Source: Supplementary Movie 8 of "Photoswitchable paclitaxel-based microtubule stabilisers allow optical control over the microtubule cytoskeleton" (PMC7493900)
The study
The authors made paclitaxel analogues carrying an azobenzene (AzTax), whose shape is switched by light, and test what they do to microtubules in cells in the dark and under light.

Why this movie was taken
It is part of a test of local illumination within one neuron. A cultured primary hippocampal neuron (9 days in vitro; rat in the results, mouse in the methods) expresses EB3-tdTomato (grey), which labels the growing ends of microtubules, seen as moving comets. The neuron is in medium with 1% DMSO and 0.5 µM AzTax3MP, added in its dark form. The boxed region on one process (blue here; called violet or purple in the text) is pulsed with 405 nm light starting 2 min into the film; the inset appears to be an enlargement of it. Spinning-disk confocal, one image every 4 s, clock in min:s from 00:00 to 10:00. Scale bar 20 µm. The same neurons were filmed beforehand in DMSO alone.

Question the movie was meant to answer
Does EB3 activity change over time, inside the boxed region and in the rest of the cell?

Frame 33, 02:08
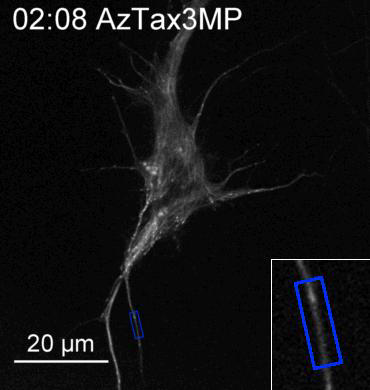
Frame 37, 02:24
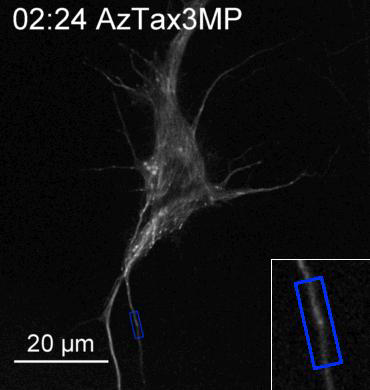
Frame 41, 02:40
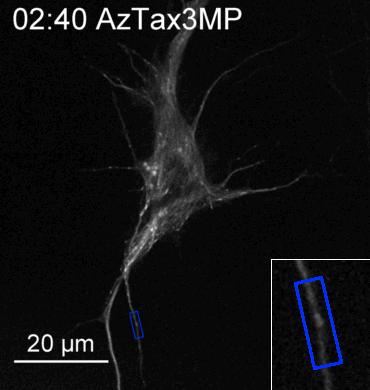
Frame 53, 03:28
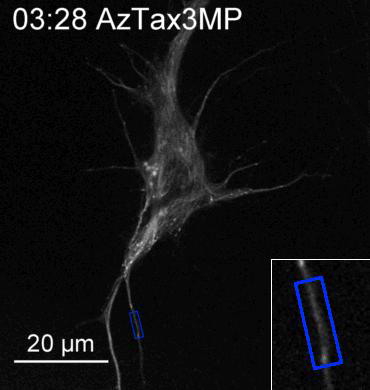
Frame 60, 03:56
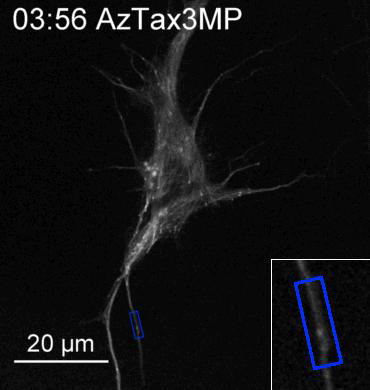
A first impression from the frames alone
The unlit soma loses growing ends before the lit stretch does. Frames (notes' counts): transient EB3 spots in the soma fall from about 17 per image to about 13 within 40 s of the first pulse and about 10 by 03:28. The box still shows a cap in about 67% of images until 05:00 and has no trackable cap only from about 05:24. The lower process base falls later than the soma. Established: cis drug made only in the box should act there first and reach the soma later and diluted. Inference: the order argues against simple spread from the box. It suggests slow uptake or action of the trans form, unintended switching by scattered or ambient light, or a soma with more drug-sensitive microtubules. Caveat: the box holds only one or two comets at a time, so its onset is poorly timed.

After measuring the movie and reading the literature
Cell body loses growing microtubules before any light
In both of the two drug-treated neurons measured, growing microtubule ends in the unlit cell body fell by about a third before the local light pulses began, so this early loss cannot come from drug switched on in the lit box; the dark form of the drug is the likeliest cause but was not tested alone in neurons.

Two films that would settle the cause do not exist in the paper's set: neurons in drug without pulses, and neurons after a vehicle exchange. What follows separates what is seen from what is inferred.

The first reader saw the unlit soma lose EB3 comets before the lit box and argued against simple spread of activated drug. The loss is real; its stated timing is wrong. Somatic counts in Movie 8 run 16.6, 11.6, 11.7 and 10.6 per image before the first pulse, then 7.2 by about 03:00 and 3.4 late. The fall began before the pulse, not within 40 s after it. The same soma in DMSO, with the box pulsed throughout, is nearly steady: 0.95 before 02:00 and 0.91 late, against 0.69 and 0.21 with drug. A second neuron repeats it: 0.66 [0.59, 0.74] with drug, 1.00 [0.92, 1.08] in DMSO. That is 2 of 2 neurons with drug, 0 of 2 without.

The order soma-then-box is clear in 1 of 2 neurons. In Movie 8 the soma half-falls at 124 s [80, 172] and the box at 320 s [192, 352]. In Movie 6 the box comes first by point estimate, 140 s [116, 184] against 184 s [164, 212]. The box holds one or two comets and shows a chance gap even in DMSO, so the order carries little weight; the pre-pulse onset carries the argument.

A fall that starts before 405 nm light cannot come from drug switched in the box. The likeliest cause, inferred, is the dark form acting as it enters: filming began immediately after addition, dark activity is documented, and comets are slightly slower than in DMSO from the first minute. Several results go against a simple whole-cell action. Outside the soma, pre-pulse counts with drug hardly differ from DMSO, the Movie 8 box is unchanged until about 240 s, HeLa comet density was not significantly lowered in the dark, and sharpness slips about 5% early in both drug films. Inadvertent switching and handling stress remain open, and later loss may include spread from the box.

The source paper covers this partly. It admits dark activity and a reviewer raised it, but Fig. 6 measures process areas by mean intensity, not somatic comets. Mean intensity in the soma barely moves while comets vanish. The "pre-photoswitching baseline until 02:00" is therefore unsafe for these two somata. Left as new is this early somatic loss. Whether somata are truly more sensitive than processes, seen in 4 of 6 process areas, is open because detection bias may explain part of it.

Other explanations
1. Z drug spreading from the box: excluded by timing for the fall before 02:00, barring an error in the pulse timestamp (0.03). May contribute to the later fall (about 0.4), untested.
2. Unintended switching by ambient or 561 nm imaging light, or residual Z in the stock: fits the onset. The paper's table gives 11% Z at 530 nm; 561 nm was not tabulated in what I read. Against: unlit HeLa cells filmed at 561 nm kept most comets. 0.12, untested in neurons.
3. Medium exchange, temperature or handling stress: uncontrolled, since every neuron drug film follows a medium change. Against: the loss deepens for 8 min rather than recovering. 0.10.
4. Cumulative phototoxicity (drug film is always second): DMSO somata stay at 0.91 and 0.92 over 10 min. 0.05.
5. Focus or detection: sharpness slips about 5% early in both drug films (0.171 to 0.163; 0.190 to 0.180) and hardly in DMSO, which partly reflects comet loss but may include focus. Movie 6 has a brightness step near 212 s, after the pre-pulse fall, so its late numbers are less safe; with a brightness-scaled threshold its soma still falls 22.9 to 4.5. As sole cause 0.05.

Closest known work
PMC7493900 (source paper, opened at passages) is the nearest. Same: dark AzTax3MP is active on microtubule dynamics. Different: reported in HeLa as slower comets without significant loss of number. Left as new: in 2 neurons, somatic comet number falls about a third before the pulses.
PMC12718633 (opened at passages): acute 10 nM Taxol in live rat hippocampal neurons damps sliding of stable microtubules; no soma-versus-process EB comparison in those passages.
PMC9145521 (opened at passages): review restating AzTax3MP results; nothing on neuronal somata in the passage returned.
PMC5746200 (not opened; abstract): stable and dynamic microtubules coexist in dendrites; a possible basis for differing sensitivity, a lead only.
Seven title-and-abstract searches showed no report of soma-first comet loss under a taxane; absence there is weak evidence.

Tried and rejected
- Mean intensity as readout: nearly blind to comets.
- Single step for the soma (172 s): forces one break on a steady fall; ramp from 0 s used.
- Uniform dimming as the whole explanation: roughly fits low thresholds but predicts too few bright survivors late.
- Progressive slowing as the reason for lost spots: speeds hardly change within Movie 6 (soma 6.2 to 6.0 µm/min) while tracks collapse 39 to 3 per min; Movie 8 late soma has only 4 tracks.
- "Whole neuron affected from the start" by comet number: not supported outside the soma, dropped.
- Comparing absolute counts across films (end of Movie 7 with start of Movie 8): dropped, thresholds and brightness differ.
- HeLa Movie 12 (dark drug) v 14 (DMSO): bright spots drift from about 60 to 40-57 v about 70-90 to 56-79, but cells were preincubated, TIRF, with early brightening; weak.

